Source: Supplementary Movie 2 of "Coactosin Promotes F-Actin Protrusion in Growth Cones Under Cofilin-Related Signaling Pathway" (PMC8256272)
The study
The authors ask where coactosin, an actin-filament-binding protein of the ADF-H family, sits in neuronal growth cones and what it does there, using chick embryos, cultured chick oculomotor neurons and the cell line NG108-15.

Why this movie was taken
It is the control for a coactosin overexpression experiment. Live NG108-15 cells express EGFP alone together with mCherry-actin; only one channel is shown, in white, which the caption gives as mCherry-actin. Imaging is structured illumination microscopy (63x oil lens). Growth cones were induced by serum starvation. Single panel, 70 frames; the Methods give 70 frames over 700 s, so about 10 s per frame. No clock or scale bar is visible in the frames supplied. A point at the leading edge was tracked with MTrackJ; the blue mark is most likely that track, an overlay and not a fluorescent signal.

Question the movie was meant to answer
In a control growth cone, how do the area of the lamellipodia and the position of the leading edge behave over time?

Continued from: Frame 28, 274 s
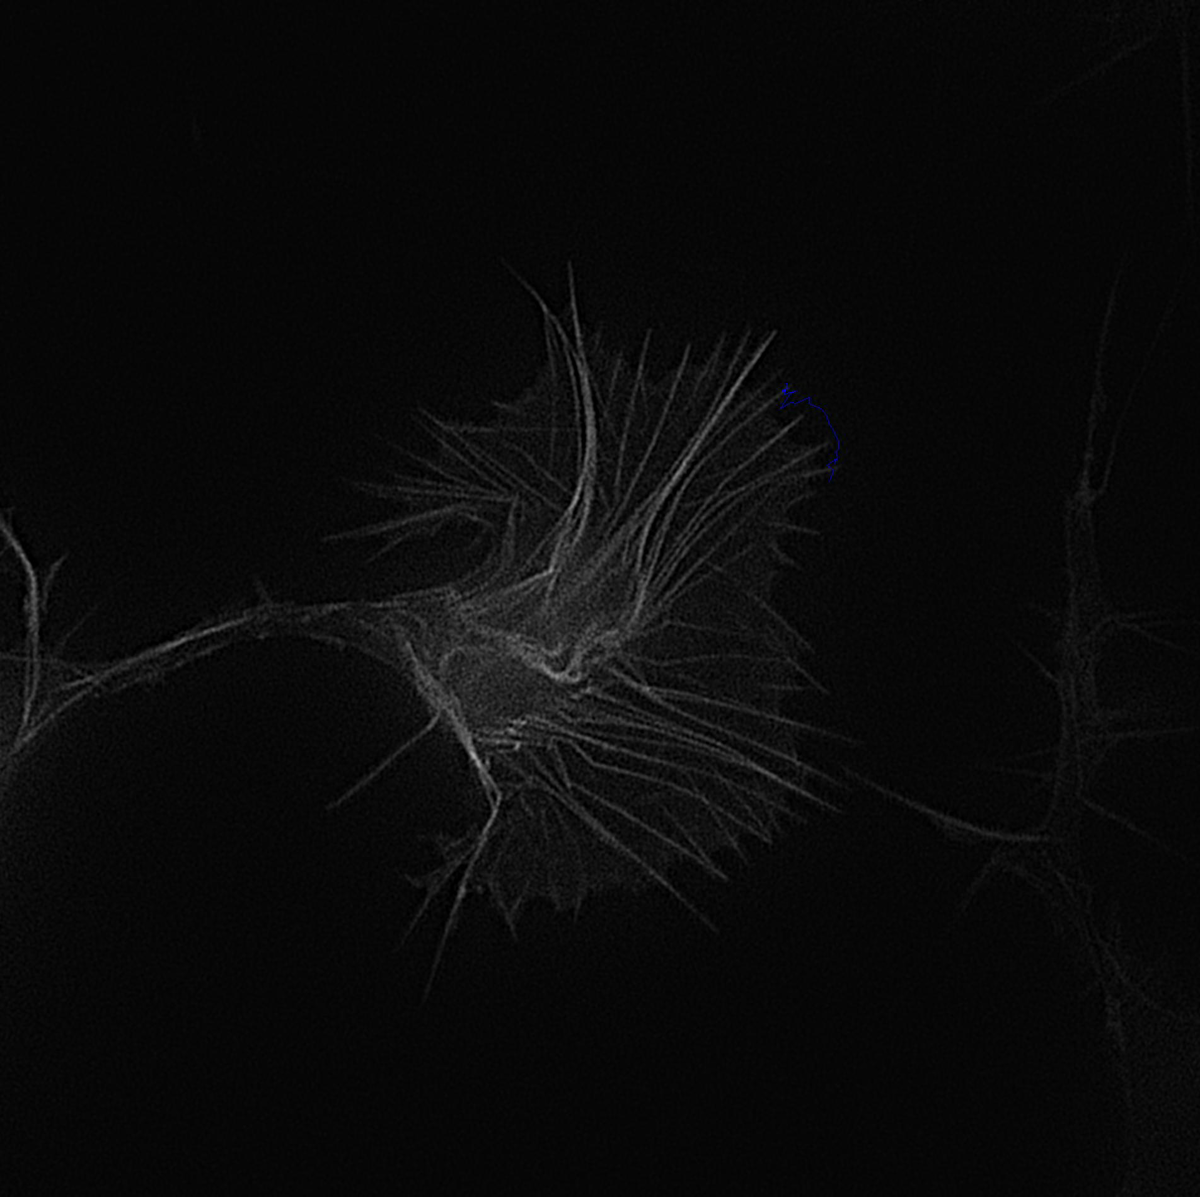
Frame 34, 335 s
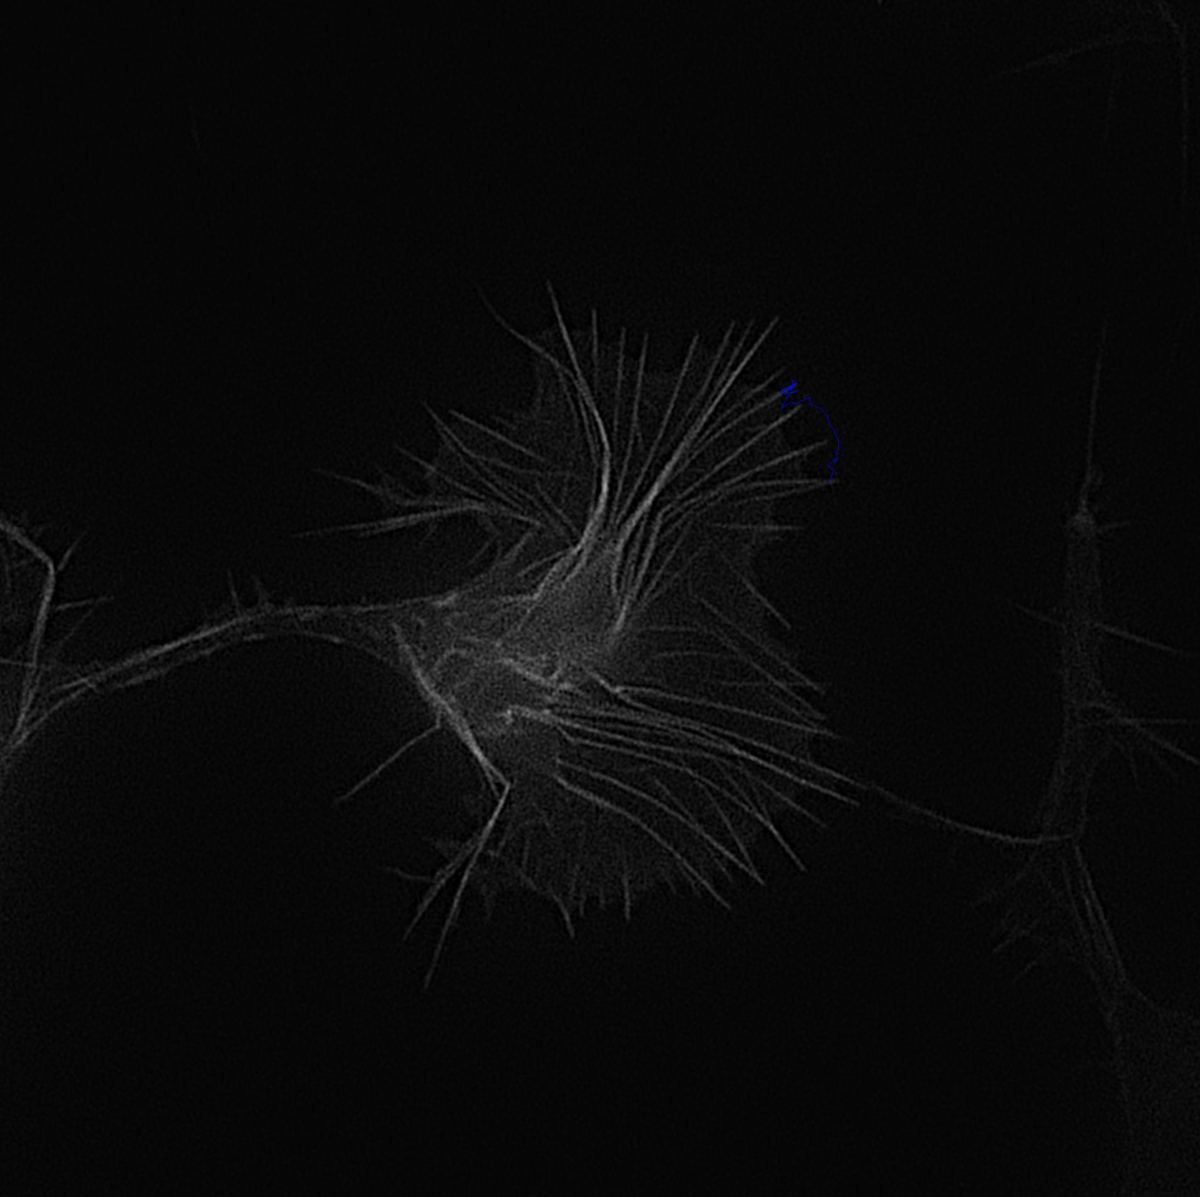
The growth cone thins a second round of folded actin at its centre, partly repeating the earlier turnover. The limb tying the central elbow to the upper bundles weakens by about 314 s, yet the elbow's inner arm remains a continuous segment at 335 s; most hooks at the opposite flank's roots vanish. Severing and depolymerisation probably contribute, but all these losses come in the single step, 304 to 314 s, in which focus is corrected, so their abruptness is unreliable. New folding appears farther out, as bundles near the tracked one develop sharp kinks and the neurite-side elbow moves inward, consistent with continued retrograde transport.

At the edge, the distal veil withdraws further and now lies roughly a sixth of the fan's length behind its starting line, while spikes and veil on the opposite flank extend. Loss at one face is thus offset by gain at its neighbour. The tracked tip jumps outward briefly around 314–325 s and returns. The upper sheaf bends more, its tip withdraws slightly and swings neuriteward, and neighbouring spikes stand out more separately. Opposite-flank bundles sweep distally and bow; one remains in line with the neighbouring cell's filopodium, though adhesion cannot be judged.

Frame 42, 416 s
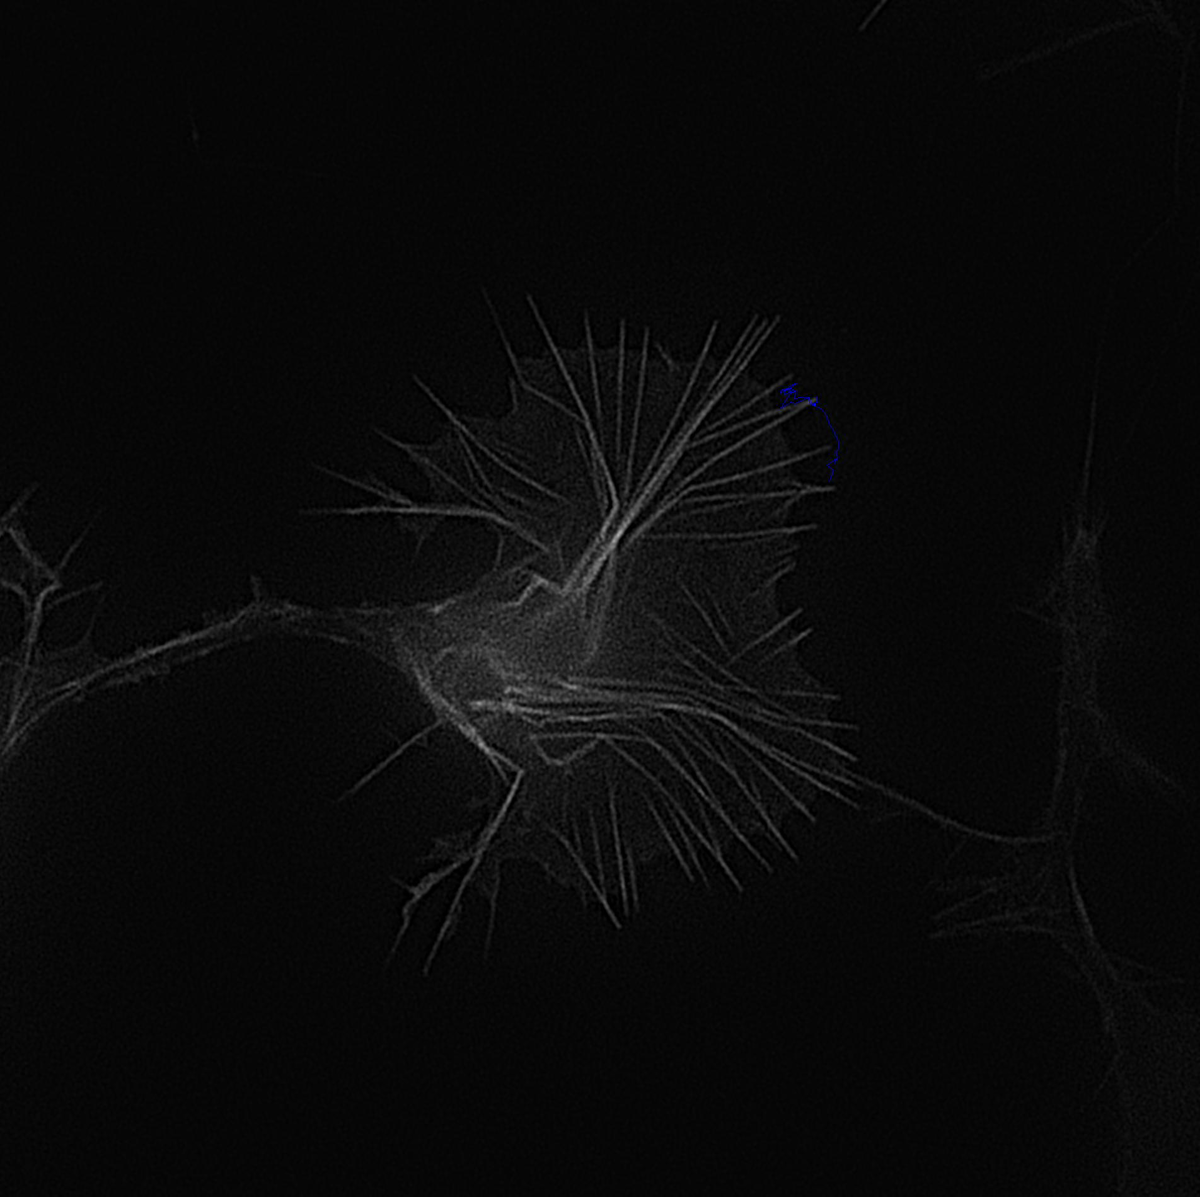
The growth cone is reeling its bundles into fewer, stouter cables, while its distal face stops withdrawing and starts to advance again. The upper sheaf and the tracked side's bundles draw together at their roots into one trunk. By about 375 s the sheaf's smooth bow has sharpened into a corner, and the actin at its base has folded into a zigzag beside the neurite. On the opposite flank, an inner bundle end starts folding by 365 s and becomes a V. Continued inward transport, probably with crosslinking and myosin II, would explain both gathering and buckling; neither factor is labelled.

At the distal face, a smooth concave notch in the veil is deepest around 355–386 s. From about 396 s new oblique bundles and veil begin to fill it, so assembly there has probably overtaken flow and loss. Along the opposite flank, short spikes become long ribs reaching well inside the veil. Sharper focus from 396 s exaggerates some of this and the clearer scalloping.

The tracked point moves distally after 386 s, with only a little outward gain, partly retracing its path; two spike tips converge there, so it may have switched to an adjacent spike. Lamellipodial area appears little changed.

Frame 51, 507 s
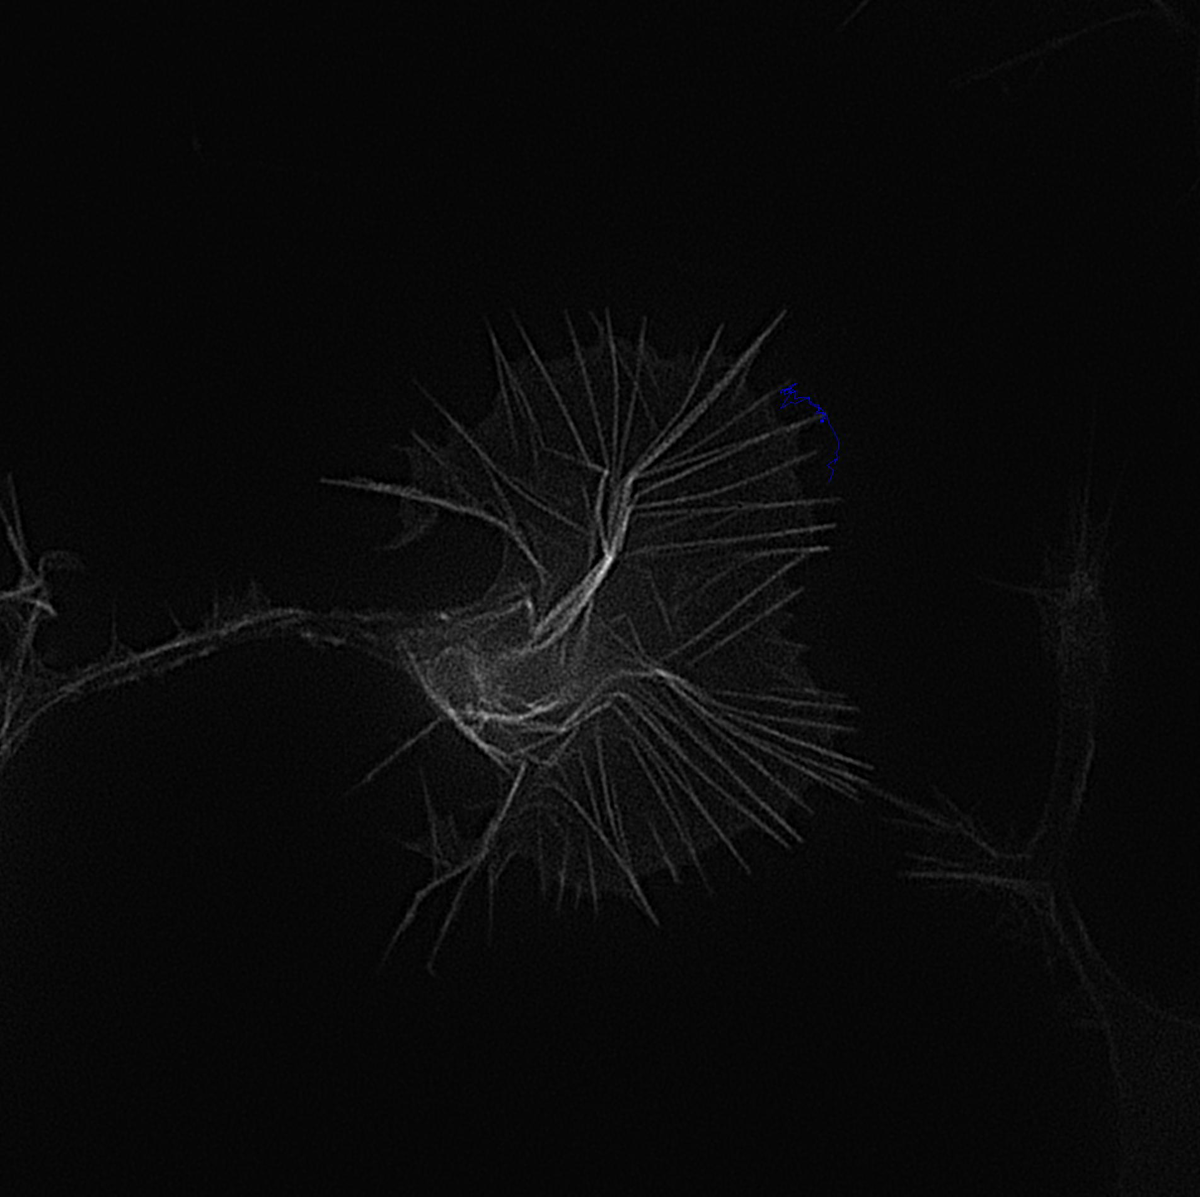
The growth cone keeps compacting its bundles into a few convergence points while its distal edge fills in. On the opposite flank, the nearly parallel cables bow by 446 s, then buckle into an arch with an angular crest by 467 s. By 507 s many ribs radiate from that crest, and the older V has been drawn toward the centre and flattened. On the upper side, bundles tighten into one narrow trunk, with sharper kinks where the sheaf and its neighbours enter it. Buckling on both sides is what inward flow meeting resistance would produce; myosin II and crosslinkers probably contribute.

At the margin, the long spikes between the sheaf and the tracked spike zipper into one by about 446 s, and the tracked spike joins its neighbour along most of its length by 497 s, while several neurite-side spikes shorten. Veil and spikes advance across the distal notch and its outline becomes rounder, suggesting that assembly outpaces loss there. Defocus around 467–477 s hides the timing. The tracked tip creeps distally along the edge and ends slightly inward, so it misses this distal gain; lamellipodial area probably rises slightly at most.

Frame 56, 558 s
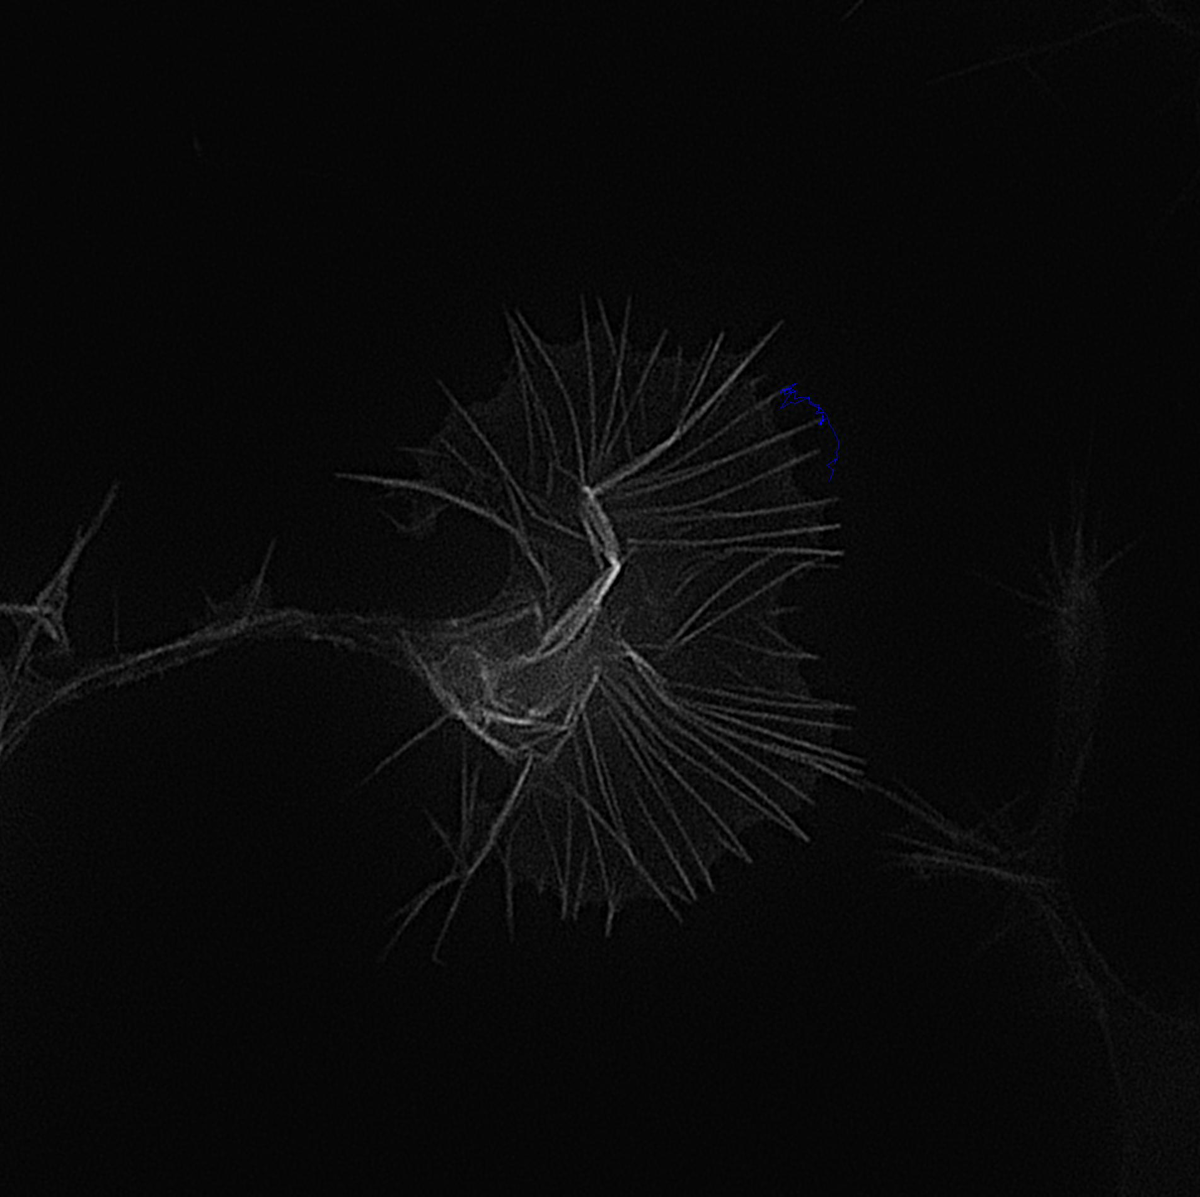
The growth cone keeps folding its inner actin while holding its edge, and one of its convergence points now comes apart. On the upper side, the trunk bends in stages into a zigzag: its two strands, the old sheaf and the bundle beside it, draw into one thick segment by about 538 s, and the corner where the upper bundles enter swings neuriteward while the inner corner stays nearly fixed. Inward flow against a resisting base would explain this, perhaps helped by myosin II.

On the opposite flank, the arch moves inward and its continuous crest breaks up by about 538 s. Its ribs end in two separate roots, as expected if filaments are severed at the sharp bend, although sliding apart is also possible.

Several ribs there lengthen and the veil gains slightly, whereas the tip of the zippered spike beside the trunk withdraws a little. The tracked tip barely moves, so local gains and losses still nearly cancel. The neurite shaft also extends a filopodium from a small triangular veil, showing that protrusion is not restricted to the growth cone.

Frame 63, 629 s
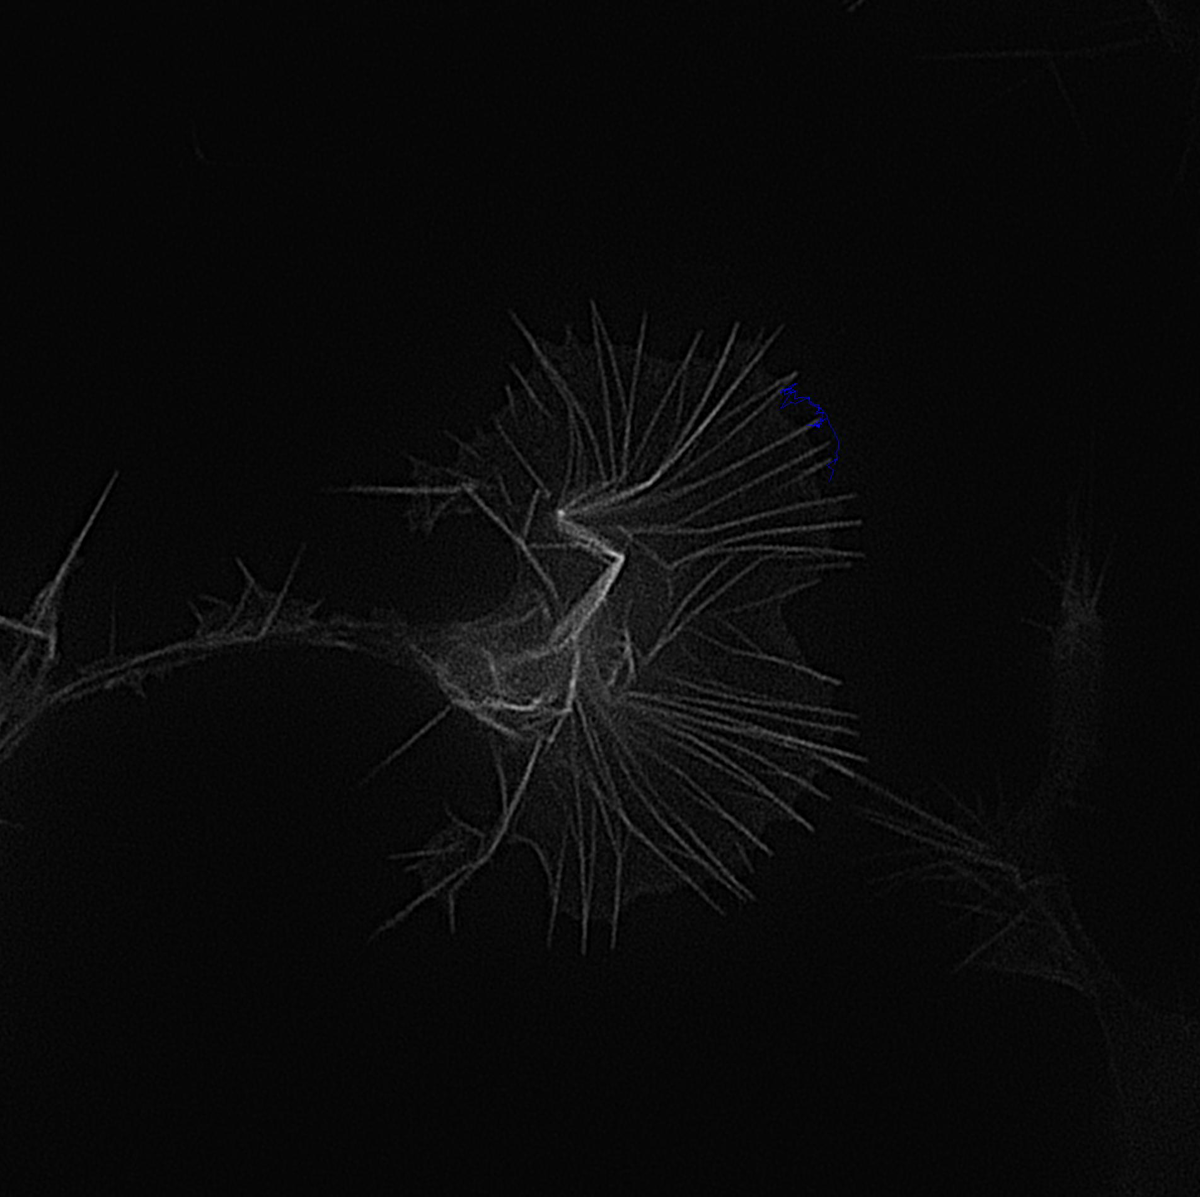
The growth cone keeps drawing its upper trunk inward faster than the inner base yields. The corner where the upper bundles enter moves neuriteward and inward, mostly before about 609 s, while the inner corner barely shifts, so the segment between them swings crosswise and the zigzag tightens. That fits the earlier picture of inward flow against a resisting base. On the opposite flank, the rib roots first fold into a hook, around 578 s, and the hook then thins as the ribs converge deeper, consistent with another round of buckling followed by disassembly.

At the edge, distal bundle tips now gain a little outward ground, but veil withdraws from the opposite flank's neurite side. This opens a concave gap that leaves the stout filopodium there with its own small, spiky veil. Gain and loss roughly offset, so lamellipodial area probably changes little. The tracked tip dips inward around 578 s and recovers. The neurite shaft's triangular veil broadens and carries several filopodia, so local assembly there has outlasted the first outgrowth.

